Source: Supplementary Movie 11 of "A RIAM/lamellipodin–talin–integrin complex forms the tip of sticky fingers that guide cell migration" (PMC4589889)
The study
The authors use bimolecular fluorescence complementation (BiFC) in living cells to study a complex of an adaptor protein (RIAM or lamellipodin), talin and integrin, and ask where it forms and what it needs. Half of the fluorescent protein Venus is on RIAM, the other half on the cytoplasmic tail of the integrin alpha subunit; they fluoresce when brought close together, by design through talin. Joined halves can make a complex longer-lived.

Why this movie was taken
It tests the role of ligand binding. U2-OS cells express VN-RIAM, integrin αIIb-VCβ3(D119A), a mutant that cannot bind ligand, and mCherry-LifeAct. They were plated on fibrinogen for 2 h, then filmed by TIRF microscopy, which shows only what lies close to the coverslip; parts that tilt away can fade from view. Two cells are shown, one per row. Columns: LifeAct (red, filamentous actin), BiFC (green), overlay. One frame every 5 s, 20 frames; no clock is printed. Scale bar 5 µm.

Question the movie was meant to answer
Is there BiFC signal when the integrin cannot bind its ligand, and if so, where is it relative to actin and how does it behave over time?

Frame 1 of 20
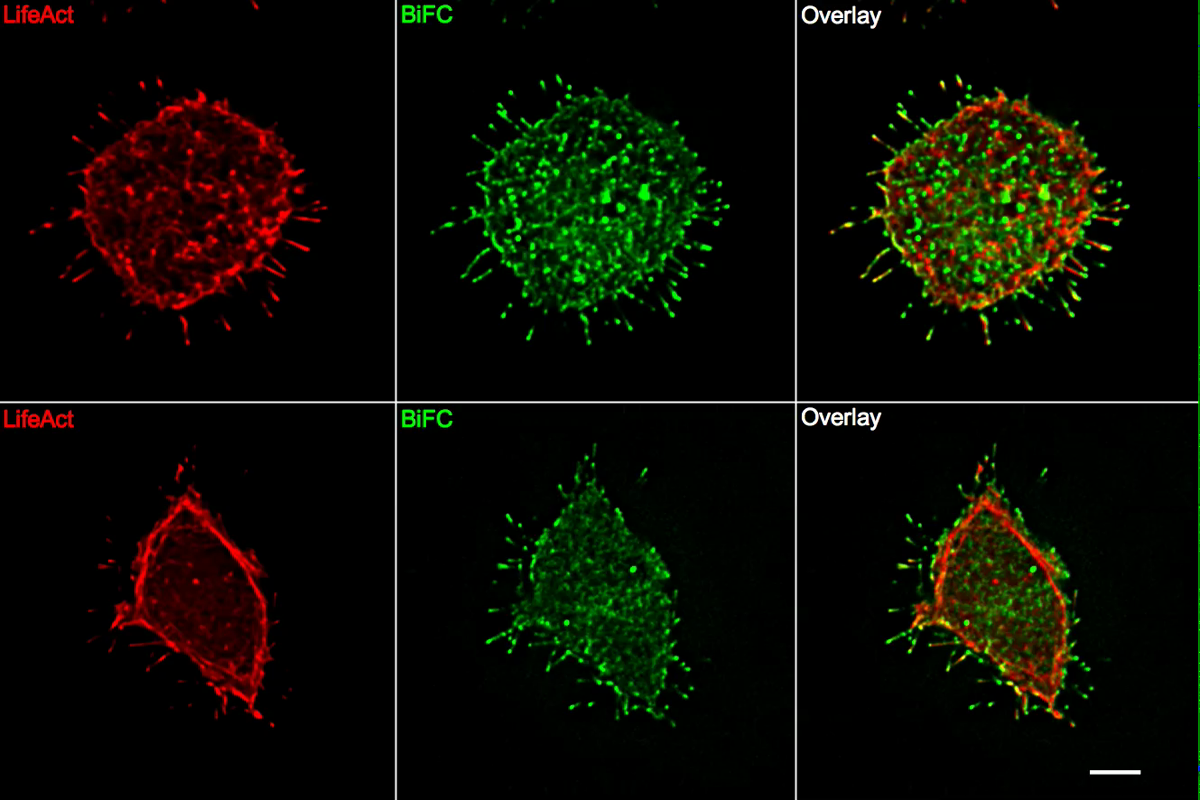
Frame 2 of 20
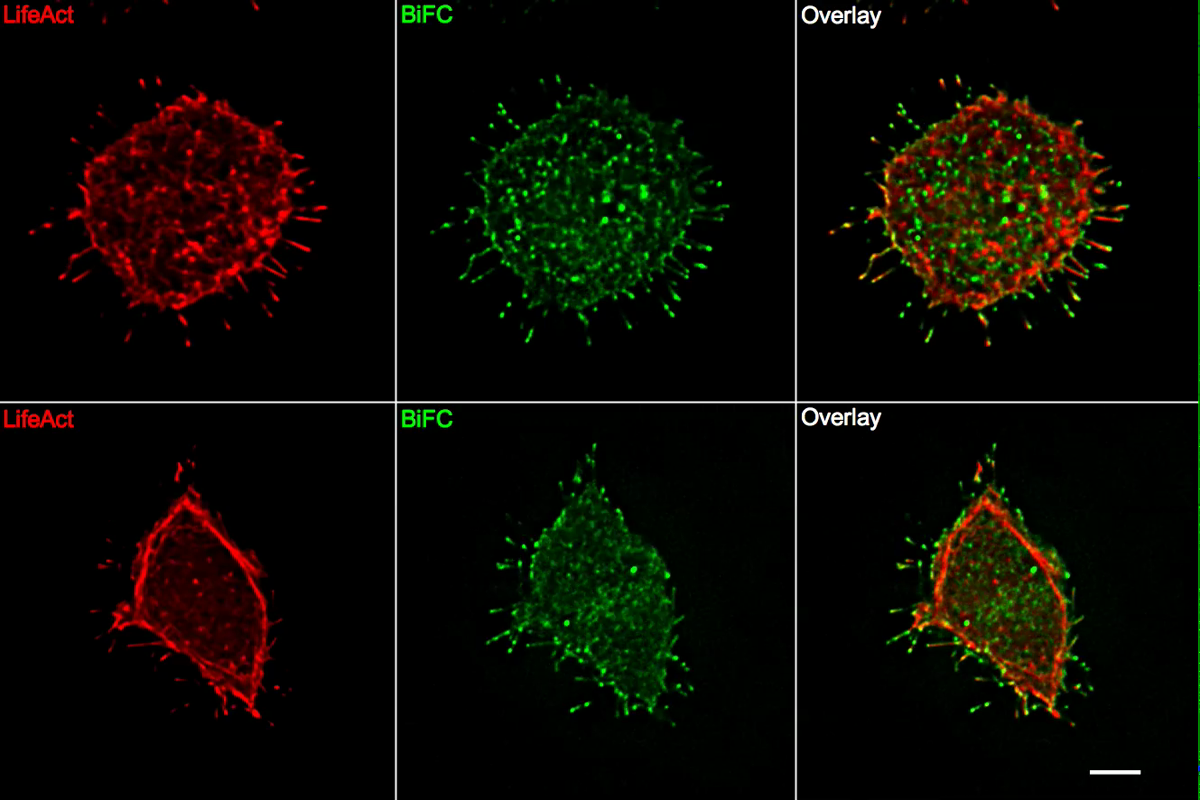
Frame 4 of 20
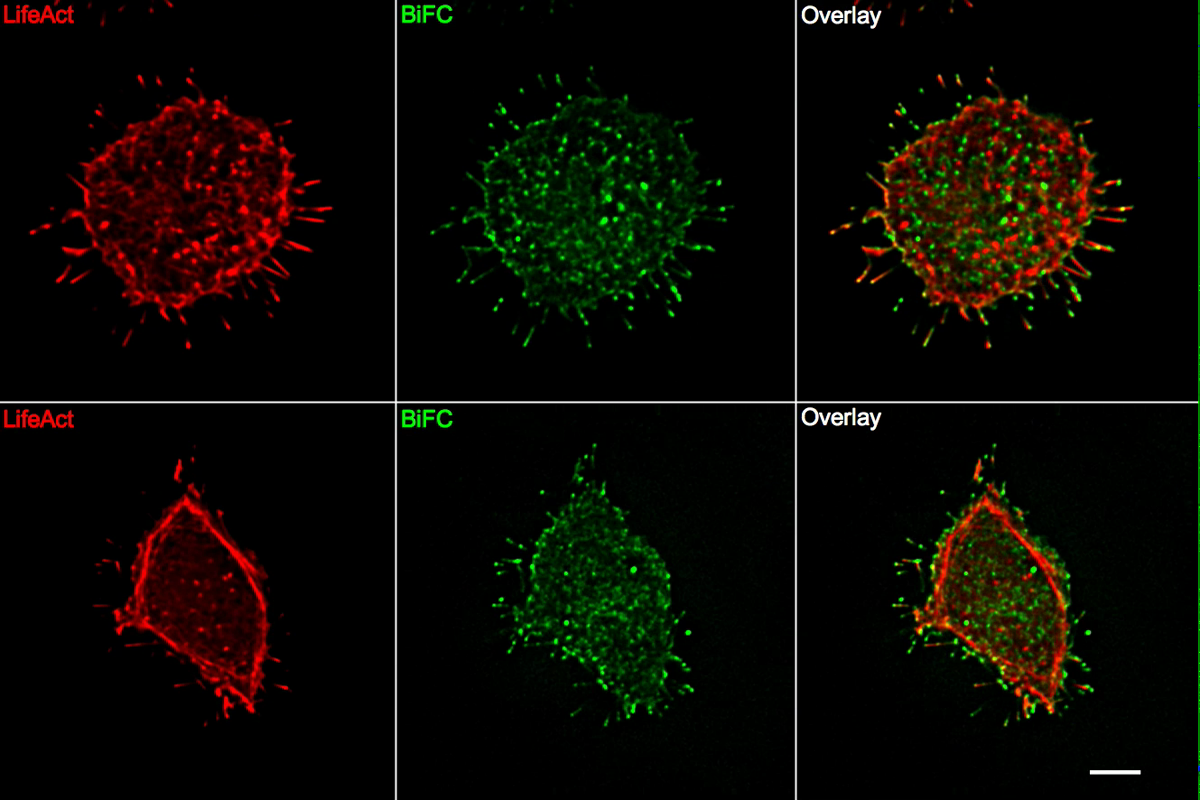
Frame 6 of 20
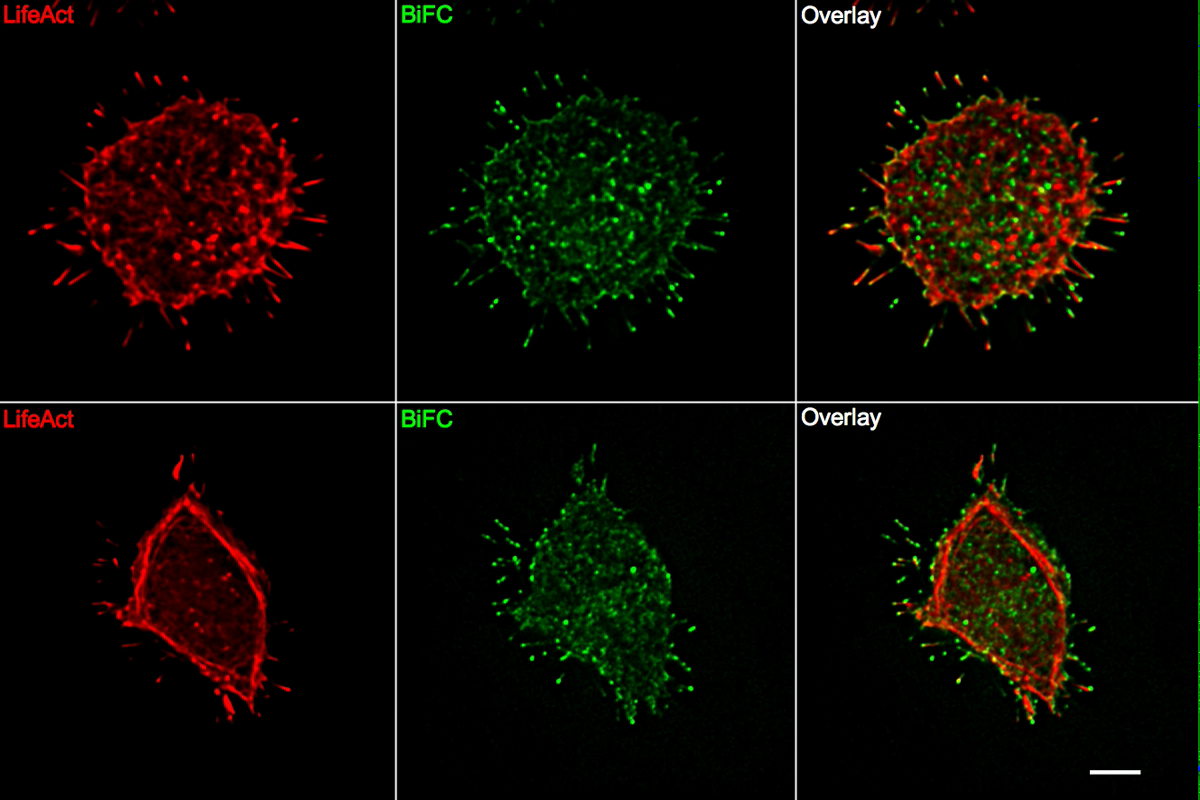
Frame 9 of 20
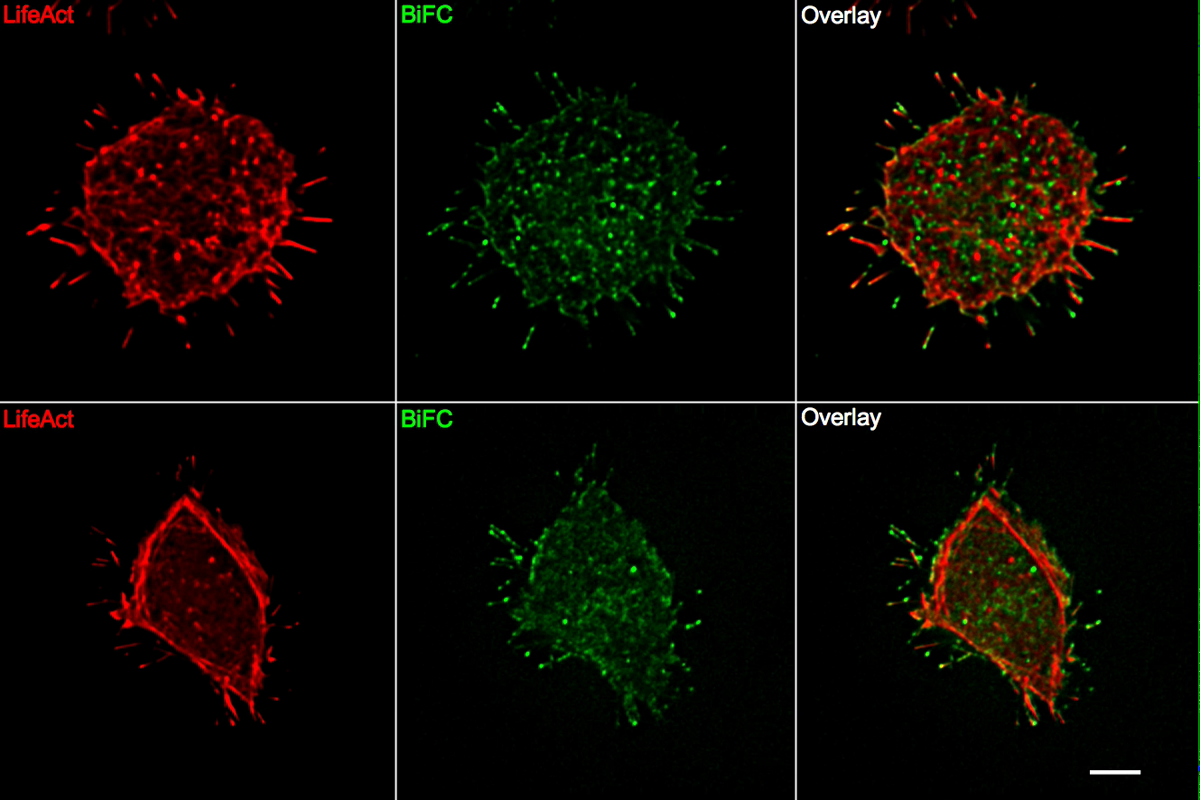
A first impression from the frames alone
A BiFC spot stays fixed while actin grows past it, unlike BiFC that rides on advancing tips of the same cell. Seen: the notes place this spot within about 0.1 µm for all 20 frames while LifeAct passes it by about 2 µm. Another BiFC tip on the lower right flank moves outward with its finger by about 1.3 µm between frames 9 and 15. Inference: there may be two pools outside the cell body, one coupled to the growing tip and one immobilised at the coverslip. Immobility without ligand binding by the tagged integrin is unexpected; endogenous integrins in the same cluster, a neighbouring lifted tip or shed membrane could explain it.

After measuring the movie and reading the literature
Actin grows past one fixed adhesion-protein spot
In one cell whose tagged integrin cannot bind its ligand, one bright spot of the RIAM–integrin signal stays in place for about 95 seconds while an actin finger with its own signal grows about 2 micrometres past it; this was seen once, and what holds the spot is unknown.

First, what could not be tested: these data have no membrane label, no stain for endogenous integrins, no photobleaching and no cell-removal or non-interacting split-Venus control. So what spot A is made of, and what holds it, is open. And the passing event was found at 1 of 12 fixed spots, in 1 of 2 cells.

The event itself is real. The cells make filopodium-like fingers although their tagged integrin cannot bind fibrinogen. Spot A lies outside the right edge of the upper cell, is present in all 20 frames and stays within an SD of 0.07 µm, or 0.05 µm over frames 7-20, with drift of 0.06 µm or less. In frames 1-2 there is no visible LifeAct at it. A finger comes from behind; its actin tip goes from 1.55 µm short of the spot to 2.1 µm beyond it. By frames 19-20 LifeAct at the spot is almost gone and the spot remains, dimmer in the last frame. A finger on the lower right flank shows the opposite behaviour: actin and BiFC advance together by 1.3 µm between frames 9 and 15.

One detail changes the reading. The passing finger carries its own BiFC, behind A at first and as a bright leading cap from frame 12. A is an older site that a second tip goes past, not a cap left by this finger.

'Two pools' is not supported. Twelve of 60 long tracks stay within 0.2 µm, but motion forms one continuous hump, and the model comparison depends on the scale used. Five of the 12 are LifeAct-poor, four of them in one flank of the lower cell; several others are simply stable actin-bearing tips.

The likeliest explanation is an old tip or bead of filopodial membrane, held by endogenous integrins or non-specific adhesion. A steep neighbouring finger is a serious rival, since the Fig. 7 legend says filopodia lie at varying angles to the TIRF plane. Shed membrane is not excluded, and BiFC may outlast the complex.

In five other movies fixed spots were rare (1/18 and 1/13 in the two usable ones) and bore LifeAct. The difference from the mutant is weak (p = 0.10; 0.03 for LifeAct-poor spots, non-independent tracks) and confounded by spreading.

The paper does not report or plot this. Fixed integrin clusters with moving filopodium beyond (PMC4167701) and second extensions from an old tip (PMC5651867) are known. What is left is one instance with a ligand-binding mutant.

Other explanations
1) Separate neighbouring filopodium, steep or lifted, with its tip in the TIRF field and its shaft out of view (about 25%). For: the Fig. 7 legend says filopodia in these unspread cells lie at varying angles to the TIRF plane; A sits slightly to one side of the finger. Against: a free tip would be expected to wander, but A's SD is 0.04-0.07 µm; this argument is an inference.
2) Shed membrane, migrasome-like remnant or debris (about 12%). For: round, LifeAct-free at start and end. Against: nothing decisive; LifeAct at the spot can be overlap from an independent finger.
3) Cap dropped by this finger during the movie: rejected (A precedes it, and it has its own BiFC).
4) Hot pixel, drift or display artefact: rejected (below 1%); nearby objects move and the spot is several pixels wide. Saturation hides intensity, not position.
5) Part of the LifeAct 'growth' is a lifted finger settling into the TIRF field: about 15%, can coexist with the others.
6) BiFC trapping a complex after actin has gone: untested, compatible with the best explanation; the paper concedes BiFC can prolong complexes.

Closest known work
Nearest: PMC4167701 (opened in passages). β3-integrin-EGFP clusters on filopodia persist while non-adherent distal sections of the same filopodium bend, recycle or move. Same: integrin cluster held while the finger beyond it moves. Differs: ligand-competent β3 on fibronectin; maturing adhesions; no BiFC; no actin passing an earlier actin-free spot.
PMC5651867 (opened in passages): second filopodial extension starts from an integrin-β1/vinculin site at the old tip, which stays at the bend. Same: integrin site behind a new tip. Differs: myosin-X-driven, endogenous β1, no ligand-binding mutant.
PMC4589889 (source, opened): moving tip complexes only.
Seen in searches only, not opened: PMC8456781 (talin and myosin-X at filopodium tips), PMC5674152 (integrins and migrasomes).
Left as new: one event in which the fixed site contains the RIAM-integrin BiFC with a ligand-binding-defective integrin and is LifeAct-free before and after actin passes.

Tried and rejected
Measurements against the reading:
- Passing test on all 12 fixed spots: positive for spot A only (1 of 12). The rest are stable LifeAct-bearing tips or spots without a visible finger crossing them; the kymograph of (113,105) in the lower cell shows actin leaving outward, but it failed the preset criteria.
- Two-pool test: one hump; log-scale BIC favours one component, linear-scale two.
- Fixity against LifeAct: for tracks of 10 frames or more rho 0.19 and 0.33, not significant; for 15 frames or more 0.62 (p 0.04, n = 11) in the lower cell, -0.17 in the upper. No general rule.
- Only 1 of 7 fixed spots in the upper cell is LifeAct-poor by median, against 4 of 5 in the lower; spot A itself is not LifeAct-poor by median (75).
- Mutant against wild type: fixed spots 9/39 against 2/31, p = 0.10; LifeAct-poor fixed 6/39 against 0/31, p = 0.03, with few cells and non-independent tracks. Not claimed.
Other rejected ideas:
- Flicker of the fixed lower-cell spots as height change: 0.24-0.35 against a median of 0.21-0.25 in cell-body spots, so not special.
- s11 inset: beads shift between frames, no clean fixed spot passed.
- 'LifeAct-negative' means below a clipped display floor, not absence of actin.
- Tracks on the printed label of the lower panel were removed by cropping in checks.

